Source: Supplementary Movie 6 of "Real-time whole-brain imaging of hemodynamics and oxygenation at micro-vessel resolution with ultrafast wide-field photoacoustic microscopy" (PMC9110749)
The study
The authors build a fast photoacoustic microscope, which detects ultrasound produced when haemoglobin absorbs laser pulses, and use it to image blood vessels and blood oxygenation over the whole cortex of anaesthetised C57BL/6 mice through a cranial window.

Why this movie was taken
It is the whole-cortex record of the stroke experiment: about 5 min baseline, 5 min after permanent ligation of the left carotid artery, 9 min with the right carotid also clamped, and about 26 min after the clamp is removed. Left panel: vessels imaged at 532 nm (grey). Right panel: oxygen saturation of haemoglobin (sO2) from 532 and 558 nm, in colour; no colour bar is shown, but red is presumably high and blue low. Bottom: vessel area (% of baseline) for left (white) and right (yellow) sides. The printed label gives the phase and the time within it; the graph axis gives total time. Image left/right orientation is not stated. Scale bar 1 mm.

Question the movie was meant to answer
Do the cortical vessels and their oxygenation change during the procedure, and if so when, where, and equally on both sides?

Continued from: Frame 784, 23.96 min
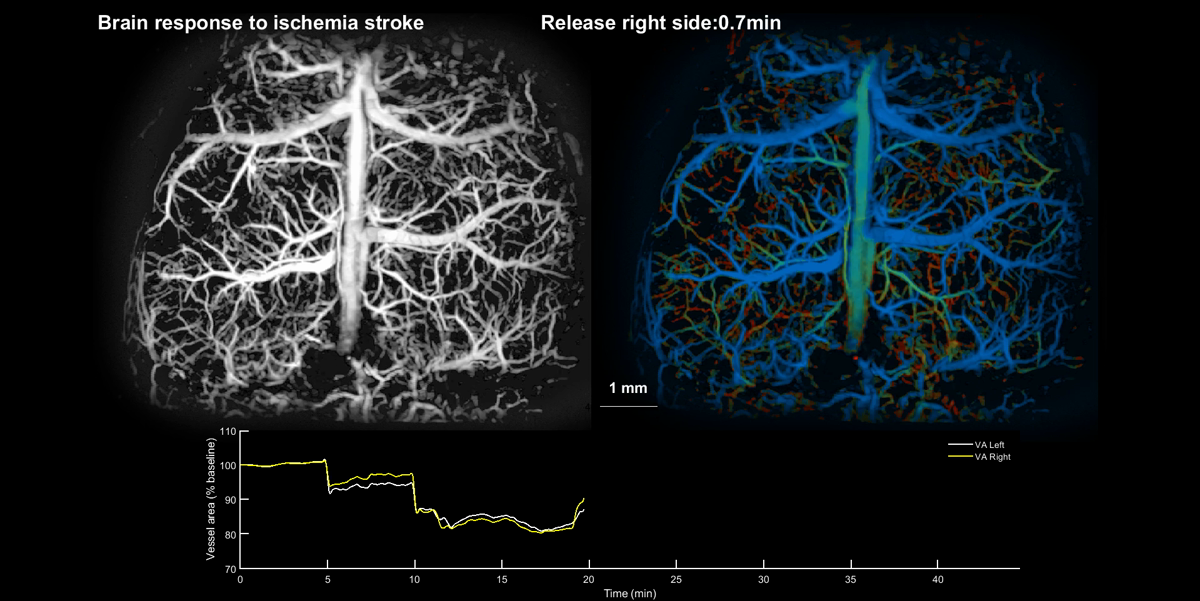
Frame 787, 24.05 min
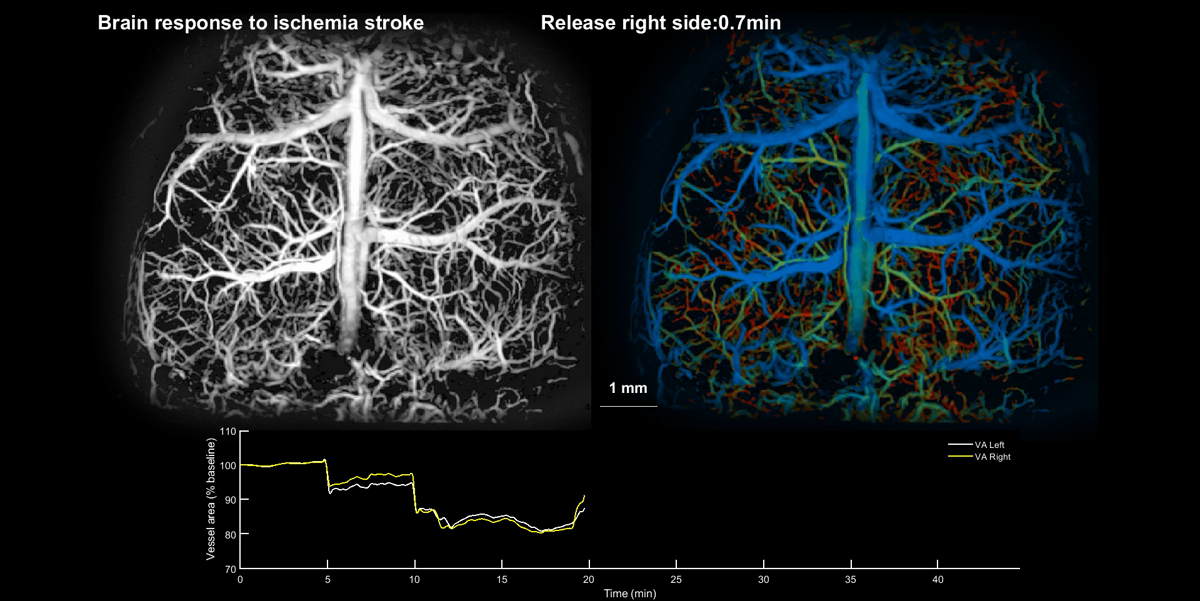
Freshly oxygenated blood now fills the cortex's arterial branches, while the veins still carry the old, deoxygenated blood. Within a few seconds at about 0.7 min after release, slender branches in both hemispheres, including one running along the sinus, rise in sO2 and become continuous paths. A branch between the two large tributaries on one side changes from mostly poorly to well saturated along much of its length, and many fine vessels around these paths follow. Both hemispheres gain, which supports crossing through the circle of Willis from the single open carotid.

The large veins remain strongly desaturated, and the sinus now drops, most clearly in its anterior part. Restarted flow is probably pushing the tributaries' oxygen-poor blood into it, which favours the washout I suggested earlier. Because arterial branches and sinus move in opposite directions, uniform wavelength drift cannot explain this alone.

Vessel area gains only about another point, to roughly 91% right and 87-88% left, so oxygenation changes more than filling here.

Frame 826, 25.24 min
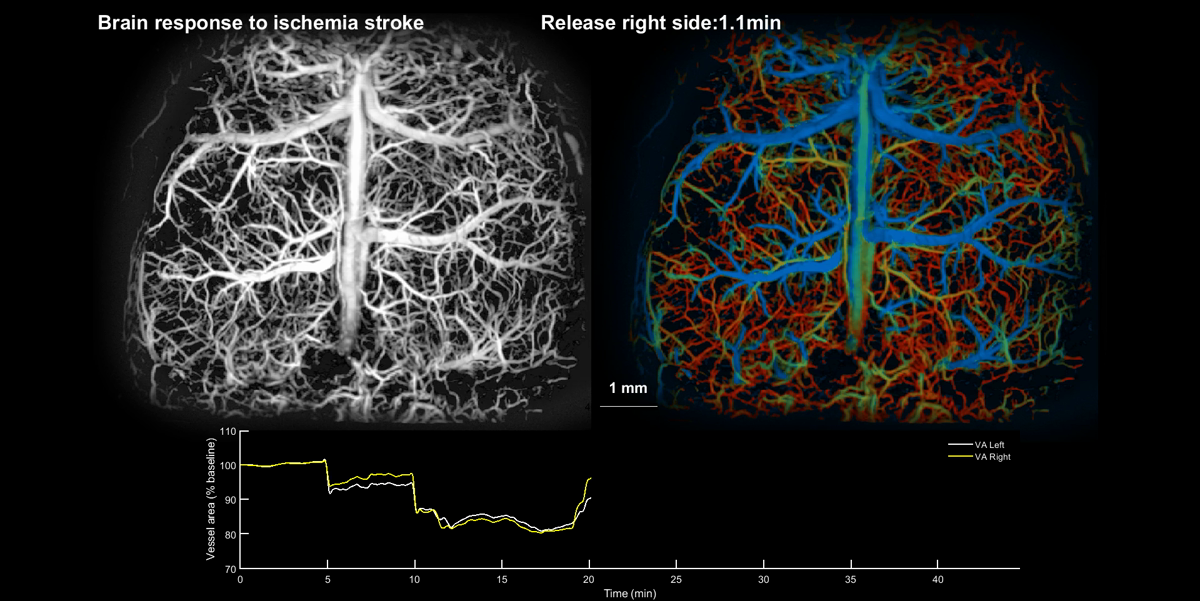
The cortex refills its fine vessels quickly, and unequally between the hemispheres. By 1.1 min after release the right side reaches about 96%, nearly its level with one carotid tied (97%), whereas the left reaches about 90%, still short of its 94%. Crossing blood therefore helps the left less or more slowly, while the mesh between surface trunks fills in on both sides.

Arterial branches and fine vessels dip in sO2 near 0.9 min, then climb together on both sides, consistent with continuing oxygenated inflow. Fine vessels read higher than the likely arterioles feeding them, which is physiologically implausible, so their absolute sO2 is probably biased.

The sinus rises, dips and rises along with the arterial branches, so its earlier drop was probably fluctuation, not evidence of washout. The large veins stay strongly desaturated. Washout should be brief once flow is brisk, so heavy oxygen extraction or still-slow drainage now seems more likely, although display clipping could hide partial recovery.

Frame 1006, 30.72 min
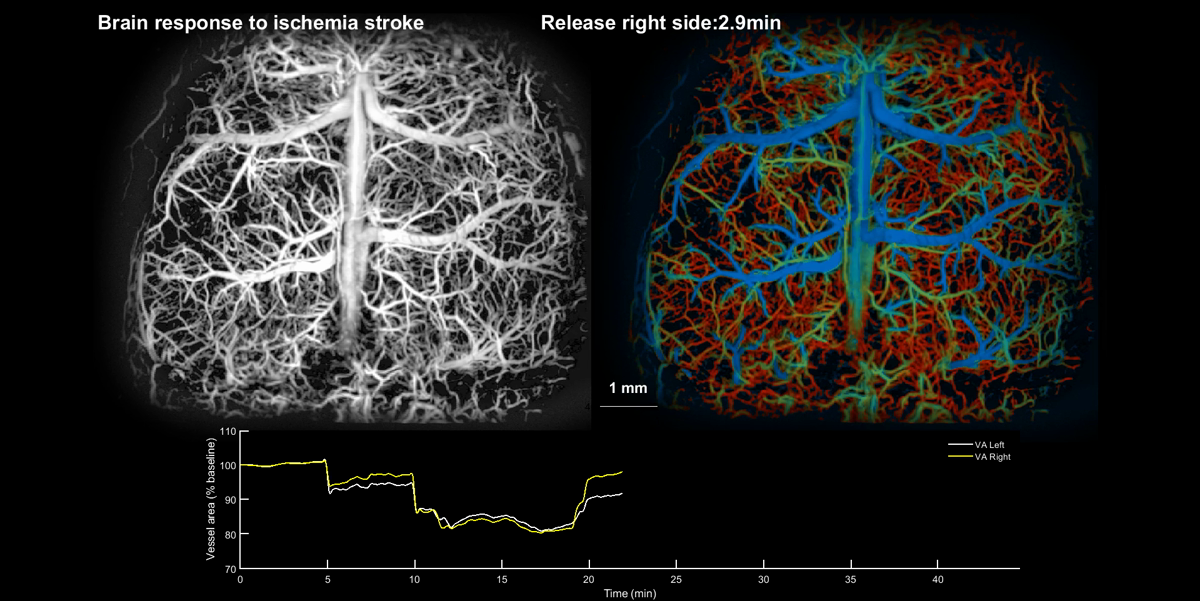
The cortex passes from fast to slow refilling, and the hemispheres settle at different levels. The steep rise ends at about 1.1 min after release; by 2.9 min the right side creeps from about 96% to 98%, slightly above its one-carotid level, while the left gains only about a point, to 91-92%. The same inlets are open as before the clamp, yet the gap has doubled from about 3 points to 6. Lower collateral pressure alone may not explain this; lasting small-vessel narrowing on the left is possible, as capillary pericytes stay constricted after ischaemia in other models.

The large veins stay strongly desaturated on both sides, even where filling has nearly recovered, which makes simple washout of old blood unlikely. Fine vessels fall in sO2 by 2.0-2.3 min, then rebound, while the likely arterial branches and sinus end lower than at 1.1 min. Reduced arterial oxygen could therefore contribute to the low venous readings, alongside slow flow or heavy extraction, but wavelength bias remains possible.

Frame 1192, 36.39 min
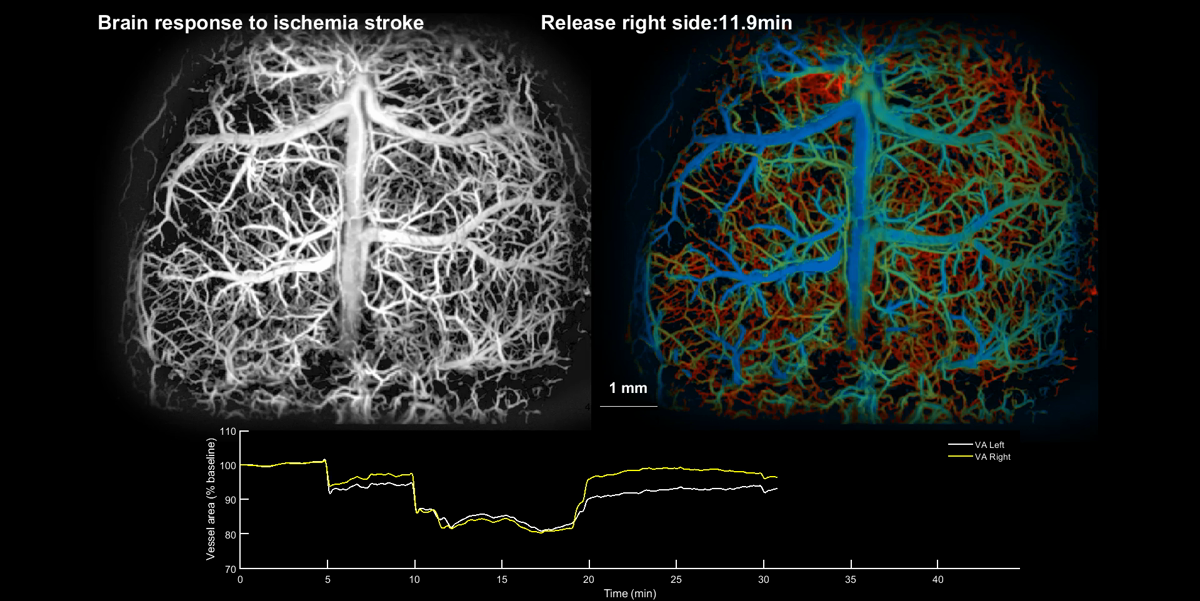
The cortex's venous oxygen recovers, then the presumably ligated hemisphere is struck by waves of vessel narrowing. Between 2.9 and 4.2 min after release, the veins on the better-supplied side and the sinus become more saturated, rising further by 7.3 min, probably as delivery catches up with demand. On the ligated side the posterior vein recovers partly and the anterior one stays poor; by 8.8 min its oxygen-poor blood appears to run along the adjacent edge of the sinus, suggesting laminar flow with little mixing.

During the labelled "first SD", presumably a spreading depolarization, fine vessels in the anterior part of that hemisphere dim by about 15% from 7.5 to 8.7 min and lose saturation. During the "second SD", dimming starts between its two large veins at 10.8 min and travels both forward and backward at roughly 2-4 mm/min; mirror-image vessels do not change. Such a front fits the inverse response known as spreading ischaemia, in which depolarization constricts arterioles in tissue at risk (PMC9903222).

The sO2 fall seen in both hemispheres began by 9.8 min, before this front, so it is probably systemic. Right vessel area peaks near 99%, then declines to 96%; left reaches about 94%, dips near 11 min and returns to 93%.

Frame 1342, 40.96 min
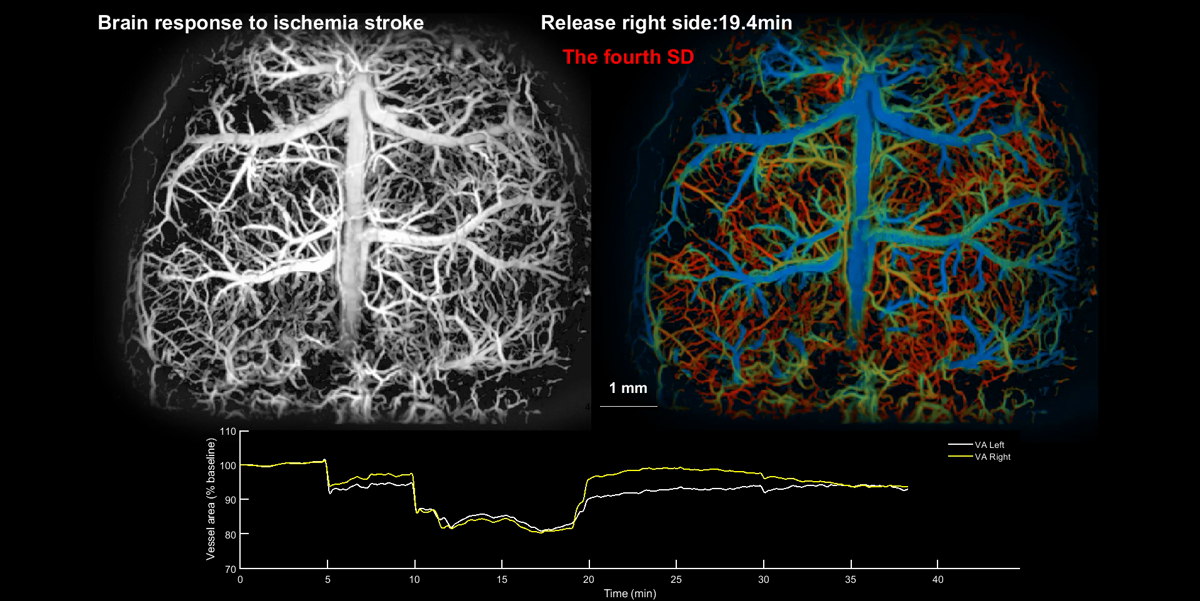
The better-supplied hemisphere loses its advantage while the ligated one is crossed by two more fronts. Between 13.2 and 15.7 min after release its two large veins and the sinus become strongly desaturated, while likely arterial branches hold or briefly rise, which argues against a body-wide oxygen fall. Its lateral fine vessels fade gradually, and right vessel area declines from about 96% to 94%, meeting the nearly flat left trace. No front crosses this side, so a slow fall in flow with greater extraction is more likely here than a local depolarization.

On the presumably ligated side, a narrowing front runs during the "third SD" (about 13.8-15.1 min) and more strongly during the "fourth SD" (18.4-19.4 min). Each starts between the two large veins and spreads forward and backward at about 3 mm/min, dimming vessels in its path; in the fourth, local sO2 also falls. Mirror-image vessels keep their signal. This fits depolarization constricting arterioles, although no electrical signal is shown.

Between these fronts, at 16.9-18.3 min, the ligated side's posterior vein becomes more saturated and passes its partner, and the anterior one rises slightly. Both lose saturation again as the fourth front passes and left area dips to about 93%, which supports the presumed orientation.

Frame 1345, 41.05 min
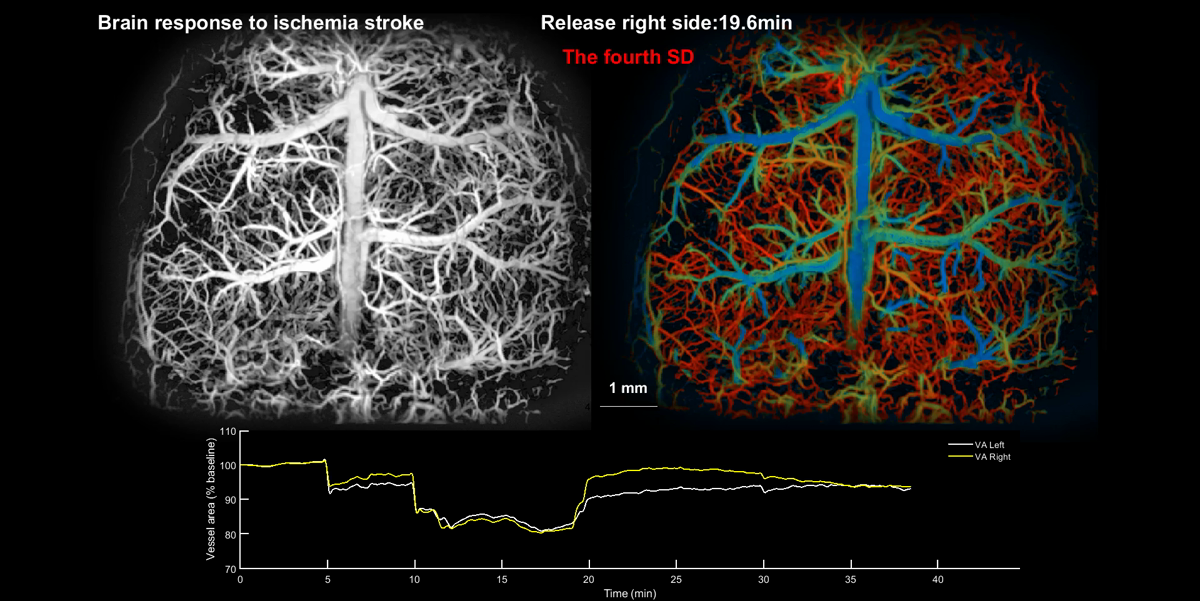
The narrowing left by the fourth front persists while oxygenation jumps across the whole cortex. Behind the posterior vein on the presumably ligated side, fine vessels toward the midline are still dim at 532 nm, and the anterior patch is only partly refilled, so the constriction of the last minute is easing but not over.

Within the same 0.2 min, fine vessels and likely arterial branches in both hemispheres read more saturated. The branch running along the sinus and those between the large tributaries become better-saturated paths, and both posterior veins rise modestly, while the anterior veins and most of the sinus stay poor. Because the jump includes the hemisphere without a front, it is more likely a systemic or wavelength fluctuation, like those at baseline, than dilation following depolarization.

The fine vessels in the front's path therefore look well oxygenated again before they have refilled: their colour reports the shared rise in sO2, whereas their weak 532 nm signal still reports few red cells or a narrow bore. Vessel area stays near 93% left and 94% right.

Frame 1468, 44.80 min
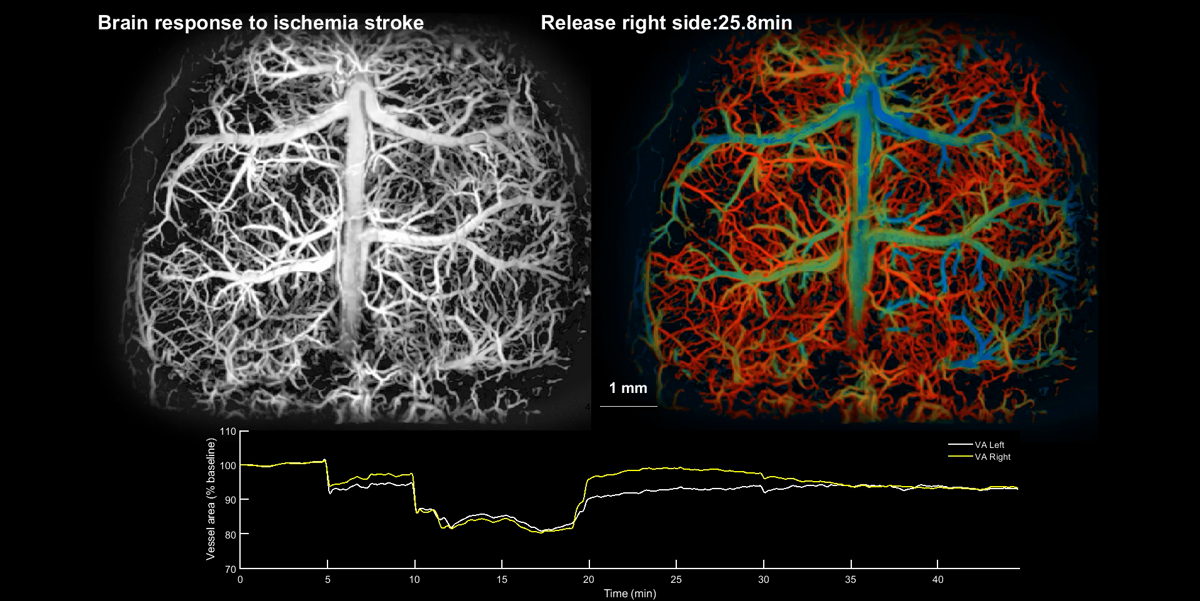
The cortex loses oxygenation quickly, suffers one more narrowing front, then regains oxygen slowly and unevenly. Haemoglobin desaturates in both hemispheres by 19.8-20.1 min after release, with likely arterial branches falling alongside the veins and sinus. This precedes the "fifth SD" label at 20.6, so reduced arterial oxygen or wavelength bias is more plausible than depolarization as the cause of the shared fall.

The fifth event itself is local: from about 20.9 to 21.7 min, vessels between the two large veins of the presumably ligated hemisphere dim by about 15% and lose saturation, then refill, while mirror-image vessels keep their signal. This front stays smaller than the previous one.

From 22.8 to 25.8 min oxygenation climbs. Arterial branches become bright, continuous high-sO2 paths, and the posterior veins and posterior sinus exceed their level before the dip, so delivery now probably outpaces extraction. The hemispheres have traded places: both large veins of the ligated side recover well, whereas on the opposite, presumably right, side the anterior vein, several smaller posterior veins and the anterior sinus stay poor.

Vessel area holds near 93-94% on both sides, so filling stays incomplete; the sides match in total area but not in venous oxygen.

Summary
The mouse cortex receives blood from both carotids and the vertebral-basilar arteries, linked by the circle of Willis, and drains largely into the sagittal sinus. On the graph clock, vessel area stayed near 100% until 5 min, although sO2 fluctuated. Tying the left carotid lowered area to about 92% left and 94% right, then collaterals probably restored it to 94% and 97%. Veins on one side, presumably the left, became oxygen-poor.

Clamping the right carotid at 10 min desaturated tributary veins bilaterally. Fine vessels lost red cells or narrowed, and area fell to 86%. About a minute later a second loss swept the presumably left hemisphere from its lateral margin toward the midline and then appeared in the other; area reached about 81% by 17 min. Release near 19 min refilled the right to 96% and the left to 90% within about a minute, whereas venous oxygen lagged by minutes.

From 7 min after release, five labelled SDs, presumably spreading depolarizations, each narrowed fine vessels locally in the presumably left hemisphere; the clearest fronts moved at about 3 mm/min. The right peaked near 99%, then declined to join the left at about 93-94% from 35 min, and by the end its veins were the poorer ones.

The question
Yes. The vessels and their oxygenation changed, and the sides responded unequally. For vessel area the movie answers clearly: the sides match at baseline, separate after left ligation (1.1 min of block), converge at low filling under bilateral block (7.2 min), separate again after release (2.9 min) and end together but below baseline (25.8 min). Fine vessels change most, while surface trunks stay filled. Timing within seconds of each ligation is not resolved, because images are held during surgery and averaged across the join.

For oxygenation it answers partly. One-sided venous desaturation at 1.1 min, bilateral desaturation at 7.2 min and local sO2 loss in the fourth SD are convincing, but baseline swings, possible wavelength bias and the missing colour scale limit smaller or shared changes. One deep shared fall came just before the left block was marked. Anatomical side is inferred, mainly because late area changes in each half of the map match the labelled traces. Vessel area does not measure flow, and this is one animal.

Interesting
First, the right side loses vessel area from about 25 to 35 min with no new occlusion, and by 25.8 min after release it holds the poorest veins, yet the narrowing fronts run in the other hemisphere. This could be delayed hypoperfusion after reperfusion. I am confident of the decline and the venous reversal, not of the cause. Laser speckle flow imaging with DC electrodes on both sides would test it.

Second, the loss about a minute into bilateral block travels across one hemisphere at roughly 10 mm/min. An ischaemic depolarization constricting arterioles is plausible: tying both carotids readily triggers one in rats, with flow dropping 15-20 s later (PMC9259535). The sweep is clear; its cause is a guess. Potassium or calcium imaging, with arterial pressure recorded, could separate depolarization from failing inflow.

Third, the sinus reads more saturated than its tributaries at 7.2 min of bilateral block. It may hold older blood or receive other inflow. In the authors' hypoxia movie the sinus falls with the other vessels, so it is not fixed at a high reading, but optical bias remains possible. Tracking labelled red cells and sampling sinus oxygen would distinguish these.

